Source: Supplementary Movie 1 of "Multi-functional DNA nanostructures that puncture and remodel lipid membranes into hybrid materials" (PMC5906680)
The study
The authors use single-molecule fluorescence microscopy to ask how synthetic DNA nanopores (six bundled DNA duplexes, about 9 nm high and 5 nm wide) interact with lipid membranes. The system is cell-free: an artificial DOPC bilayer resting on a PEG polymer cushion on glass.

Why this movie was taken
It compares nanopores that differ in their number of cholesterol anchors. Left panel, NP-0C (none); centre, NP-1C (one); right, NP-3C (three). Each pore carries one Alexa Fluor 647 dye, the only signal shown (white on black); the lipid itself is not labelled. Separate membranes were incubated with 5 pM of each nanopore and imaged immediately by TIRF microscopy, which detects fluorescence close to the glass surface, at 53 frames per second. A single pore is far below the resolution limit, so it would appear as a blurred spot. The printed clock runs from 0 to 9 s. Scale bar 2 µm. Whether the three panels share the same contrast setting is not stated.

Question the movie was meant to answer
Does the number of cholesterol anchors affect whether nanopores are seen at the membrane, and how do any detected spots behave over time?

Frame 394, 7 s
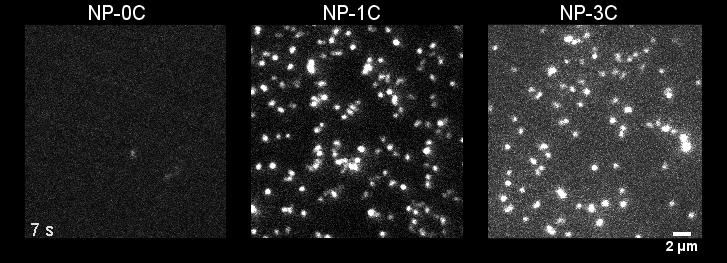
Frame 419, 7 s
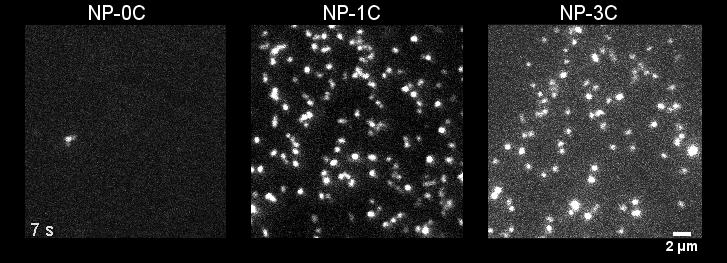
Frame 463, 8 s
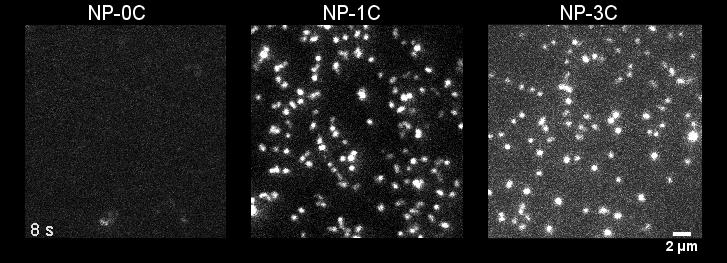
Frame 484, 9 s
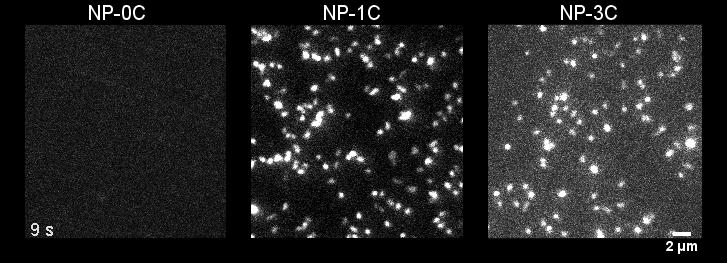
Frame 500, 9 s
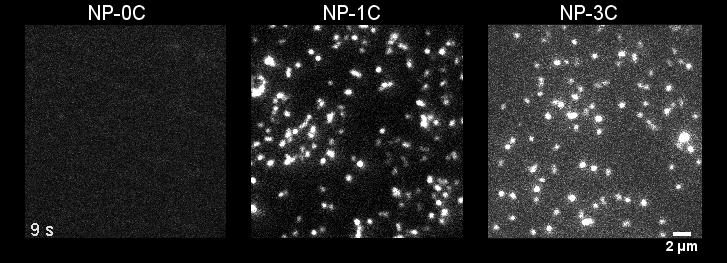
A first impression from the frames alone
Sliding one-anchor pores switch to a held state during the recording. Seen: two mobile NP-1C spots come to rest. One leaves after about 0.9 s. The other keeps the same place in the sampled frames from about 457 to 500, although a row of neighbours crosses it. Inference: pores can change from sliding to held with only one cholesterol, so holding is not purely dye stuck from the start and does not need three anchors. Two events among roughly 130 pores in about 9 s suggest about one halt per several hundred pore-seconds. If halts were mostly lasting, that would freeze much of the population within minutes to tens of minutes. One of the two reversed, so this could be a two-state exchange (tethered and snagged, or tethered and reoriented or inserted). The cause is unknown: a cushion gap, a membrane defect, or a change in how the pore sits in the bilayer.

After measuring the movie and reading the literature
Two one-anchor DNA pores stop during the film
At two places in one 9-second film a single-cholesterol DNA pore stopped dead, in one case clearly after sliding in, and the likeliest but untested cause is an occasional snag on the supported membrane rather than a change in the pore itself.

What cannot be settled comes first. The cause of the halts is untested: neither the lipid nor the cushion is labelled, and nothing reports insertion. Independent repetition in NP-1C came out negative: 0 of 2 later panels shows a halt or a release.

What is seen: in one NP-1C recording, with about 126 spots for 9.4 s, two spots became fixed. One slid in over frames 351-355, was held from 356 to 402 (0.89 s, scatter 0.29 px), then vanished at 403. The other site filled at about frame 435 and stayed filled to the end, at least 1.25 s; its arrival is hidden in a crowd. So a mobile-to-held change is traced in 1 of 2. Five matched simulated films at the paper's diffusion speed gave no hold above 8 frames, and slower ones none above 29; the detector found 10 of 10 injected pauses.

The reader's reversal is not shown. The short event's end may be release or bleaching. A release after a hold is traced only for a 12-frame NP-1C pause and for NP-3C in Movie 2.

The reader's conditional extrapolation, freezing within tens of minutes if halts last, does not come true: later NP-1C panels are about 76-83% mobile, and the paper says largely mobile at 2 h. That fits reversal, pore turnover, or a halting rate that falls with time. My data cannot choose: no halt was seen later where about two were expected, and none of 21 held sites released in 9.4 s.

A snag on a fixed irregularity is my best guess, about 55%. Two short pauses share one place within 0.3 px, and NP-3C pauses similarly on another membrane. Against it, that pair is post hoc, recurrence is at 1 of 3 pause places, and the two main sites let 31 and 38 other visits pass. A change in the pore, or joining another pore, is about 15% each.

The paper plots a small immobile NP-1C fraction (Fig. 3d), so one-anchor holding is known. Its tracking removed immobile molecules first, and Supp. Figs 3-4 show mobile pores only. The nearest opened paper, PMC6226389, describes reversible pinning with site revisits for tagged GM1 on glass. What remains new is two arrests of a one-cholesterol DNA pore: a small addition.

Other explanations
(1) Change in the pore itself (reorientation or insertion with one anchor), about 0.15. For: A and B do not recur; held sites at 60/120 min are long-lived. Against: the paper fits NP-1C with a single diffusing population (Supp. Fig. 3) and nearly unchanged diffusion to 120 min (Supp. Fig. 4), although both exclude immobile molecules so are weak tests. (2) Joining another pore or an unseen dark immobile one, about 0.15. For: A arrives in a crowd and has the highest amplitude (137 against 123 and about 105). Against: NP-1C is mostly single by intensity (Fig. 3j); clipping prevents a count here. (3) Landing from solution onto a sticking site, about 0.1 for A; B was seen sliding in. (4) Crowding or linking error, about 0.03. Separately, bleaching for the end of B, about 0.3.

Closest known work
Nearest: PMC6226389 (opened, passages): gold-tagged GM1 in DOPC bilayers on glass switches reversibly between free and pinned, revisits fixed sites, mean trapping 0.024 s, some particles trapped throughout. Same: two-state switching and site revisits in a supported DOPC bilayer. Differs: multivalent gold tag, bare glass, much shorter holds. What is left as new: two such arrests of a single-cholesterol DNA nanopore on a PEG cushion.
PMC5906680 (opened, source): immobile fractions and NP-3C cluster exchange, no single NP-1C switch found. PMC13329991 (opened, passages): DNA origami in cell membranes cycles between diffusion and confinement; living cells, many anchors. PMC5056435 (opened, passages): a peptide changes depth and its motion is reduced deeper in a supported bilayer; different molecule. PMC5371976, PMC11957375 (opened, passages): heterogeneous lipid mobility in supported bilayers, no single halts in passages read. PMC4186656, guessed from memory as the GM1 pinning paper, was not available.

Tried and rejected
Movie 3 0-min panel as an independent repeat: same recording, shifted field (template match 0.74-0.75, identical hold 356-402). Crowded diffusion: rejected by simulation. Flux bookkeeping for bleaching versus release: inconclusive. Brightness as a pore count: clipped. Recurrence in Movie 2 0-min and in main NP-3C: discarded, bright dense structures give trivial same-place pairs. Mobile fraction of Movie 2 60 min by pair correlation: fit failed. My earlier statement that most halts reverse: withdrawn. A check returned only its picture; rerun as 22 and 23.

